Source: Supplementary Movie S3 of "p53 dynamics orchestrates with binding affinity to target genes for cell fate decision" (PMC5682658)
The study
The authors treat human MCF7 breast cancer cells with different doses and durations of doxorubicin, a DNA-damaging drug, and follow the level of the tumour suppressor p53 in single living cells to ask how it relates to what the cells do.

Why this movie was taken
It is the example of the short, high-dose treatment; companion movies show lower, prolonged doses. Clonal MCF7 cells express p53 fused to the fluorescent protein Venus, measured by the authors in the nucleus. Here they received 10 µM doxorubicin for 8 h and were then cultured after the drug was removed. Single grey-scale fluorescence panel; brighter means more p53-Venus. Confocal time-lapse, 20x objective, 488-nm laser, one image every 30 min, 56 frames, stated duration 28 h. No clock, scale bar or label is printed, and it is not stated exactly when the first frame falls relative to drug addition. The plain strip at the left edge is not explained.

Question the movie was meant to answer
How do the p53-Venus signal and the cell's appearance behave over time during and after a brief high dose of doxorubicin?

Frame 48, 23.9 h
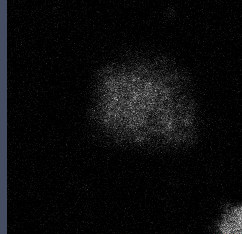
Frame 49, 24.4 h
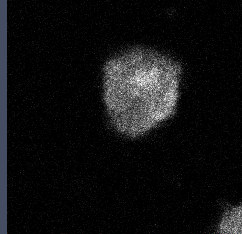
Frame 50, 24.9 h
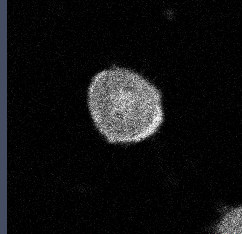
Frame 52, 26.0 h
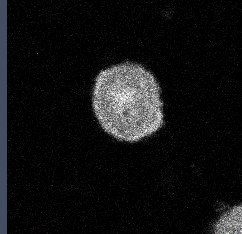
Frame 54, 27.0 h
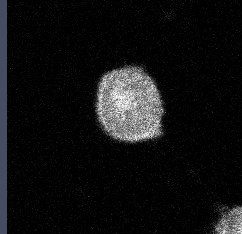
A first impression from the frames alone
After hours of slow drift, the central cell collapses within one imaging interval and its brightness about doubles. The cell is spread, dim and soft-edged at 23.9 h. At 24.4 h it is a compact, angular, sharply bounded body about twice as bright, and by 24.9 h it is rounder still. The neighbour is already bright and does not step up, so a change of gain or lamp power is unlikely. Earlier shape changes took hours, so this looks like a switch: sudden actomyosin contraction with loss of adhesion. This is inference; early apoptosis, non-apoptotic contraction, arrested mitosis and detachment all fit. A p53 threshold is not supported, because the signal was slipping back beforehand.

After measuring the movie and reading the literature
Dying cells round up and look suddenly brighter
Two fully visible drug-treated breast cancer cells rounded up within half an hour and suddenly looked over twice as bright; in one of the two the total light hardly changed at that moment, so such a jump need not mean a sudden surge of p53.

What cannot be tested comes first: without a z-stack, second reporter, chromatin or death marker, neither the amount of p53 at the step nor its cause is settled. One of the two complete events also runs against the simplest optical account.

The observation stands. In Movie S3 the central MCF7 cell is spread and blurred through frame 48. One frame later, at most 30 min, it is compact and 2.13 times brighter; no other frame-to-frame rise exceeds 1.35. Its edge sharpens from about 20 pixels to 7.5 and then 4. A stationary speck, the background and the neighbour do not step then. The neighbour, cut by the frame edge, has its own step at frames 41-42, which the first reader missed.

It recurs in one of two other movies. S1's central cell, at a lower and longer dose, pulses for days and then rounds up between frames 160 and 161. S2's central cell never does. Both complete events fit apoptotic shrinkage and loss of adhesion, which the paper uses to score death and pictures in Fig. 1c. Speed is supported down to the 30-min sampling; actomyosin contraction is plausible but untested. Doxorubicin can act on it in MCF-7 through p53, p73 and DMPK.

The useful point is about measurement. In S1 the mean rises 2.67-fold and area halves, while total changes by 3%, or 5-8% over five frames under five box and background choices. The same measure detects the cell's earlier pulses, as a 1.35-1.48-fold rise in total. So in this one cell the step is mostly concentration and focus. Three measurements limit this. The frame-to-frame noise of the total is 14-20%. Over nine frames it is up 16-23%, and it ends above the mean pulse peak, so p53 may truly rise more slowly afterwards. And in S3 the sum rises 1.75-1.90-fold. The sharper edge suggests cell body entering the focal plane, but new p53-Venus or drug fluorescence could contribute. S3's signal was falling for hours before, which speaks against a p53 surge as immediate trigger.

The paper calls such an abrupt rise a 'terminal pulse' and treats it as accumulation that enacts death. One cell cannot overturn that. Nutlin-3 traces rise smoothly, and proapoptotic transcripts do increase. The count is one of two, so the claim is confined to that cell. A constitutive nuclear reporter or z-summed signal aligned to rounding would decide how far it extends.

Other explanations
1. Genuine abrupt p53 surge (the paper's terminal pulse) as main cause: 0.15 in S1, 0.35 in S3. For: S3 sum x1.75-1.90, 1.46 times its earlier maximum; S1 total rises over the hours after rounding; mRNA of BAX and APAF1 rises late at 0.1 and 10 uM (Fig. 4a). Against: S1 total flat at the step; S3 signal falling for hours before; the 0.1 uM blot is about 2.1-fold at 60-72 h, like its earlier peaks, though a bulk blot averages cells.
2. Mitotic rounding or arrest, 0.1. No division or re-spreading by the end, and S3 shrinks further with a lateral bulge; S1 changes outline and enlarges slightly after frame 172. No chromatin marker, so not excluded.
3. Non-apoptotic contraction or detachment, 0.12. Angular first outline and centroid shift fit. No death marker in the movies; the paper's Annexin V data (about 50% at both doses) are population data.
4. Instrument step (gain, focus, stage), below 0.03: stationary speck, flat background and neighbour do not step at frame 49.
5. Doxorubicin fluorescence or autofluorescence adding to S3's whole-cell signal. Plausible from established knowledge (488-nm light excites doxorubicin); no untagged control in the text read. Does not explain the timing.

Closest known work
Nearest: PMC5682658 (source, opened). Same event pictured and used to score apoptosis; the abrupt rise is read as a p53 terminal pulse. Left as new: in 1 cell the step coincides with rounding and leaves summed signal nearly unchanged.
PMC6749264 (opened): doxorubicin in MCF-7 raises DMPK through p53-p73; DMPK overexpression causes actomyosin contraction, rounding and detachment, not blocked by a caspase inhibitor. Same cell line and drug, possible mechanism; fixed cells, no p53 reporter, no contraction timing.
PMC3899331 (opened): time-lapse of mitotic rounding and apoptosis in HeLa/Fucci2; illustrates the mitotic rival.
PMC5858021, PMC8087448, PMC3942480, PMC3901126 (search abstracts only): imaged Mg2+ rises after apoptotic shrinkage; ROCK1 cleavage in apoptotic contraction; ROCK1 in doxorubicin-induced detachment; apoptotic volume decrease.
Ten searches found no paper testing whether the p53 terminal pulse is a rounding effect; the search covers titles and abstracts of open papers only.

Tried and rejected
Instrument step: rejected by speck, background and neighbour. 'Neighbour does not step': true at frame 49 only. Pure in-plane concentration in S3: rejected, the sum rises x1.75-1.90. My earlier wider suggestion that terminal pulses in general and the paper's Fig. 2d correlation may be shape effects: dropped, as it went beyond two cells and only one supports it. Bright ring-shaped cell in S1 frames 20-28 as a reversible rounding control: not used, as it may be a nuclear p53 pulse or focus change. Other S1 cells: edge windows gave no rise above x1.49 in one frame, so no further event to count. Matching S1 to a Fig. 1d trace: not possible by eye. Black-level clipping (33% zero pixels in S3 background, 62% in S1) may hide part of the dim skirt before rounding, which would make true rises smaller than measured.

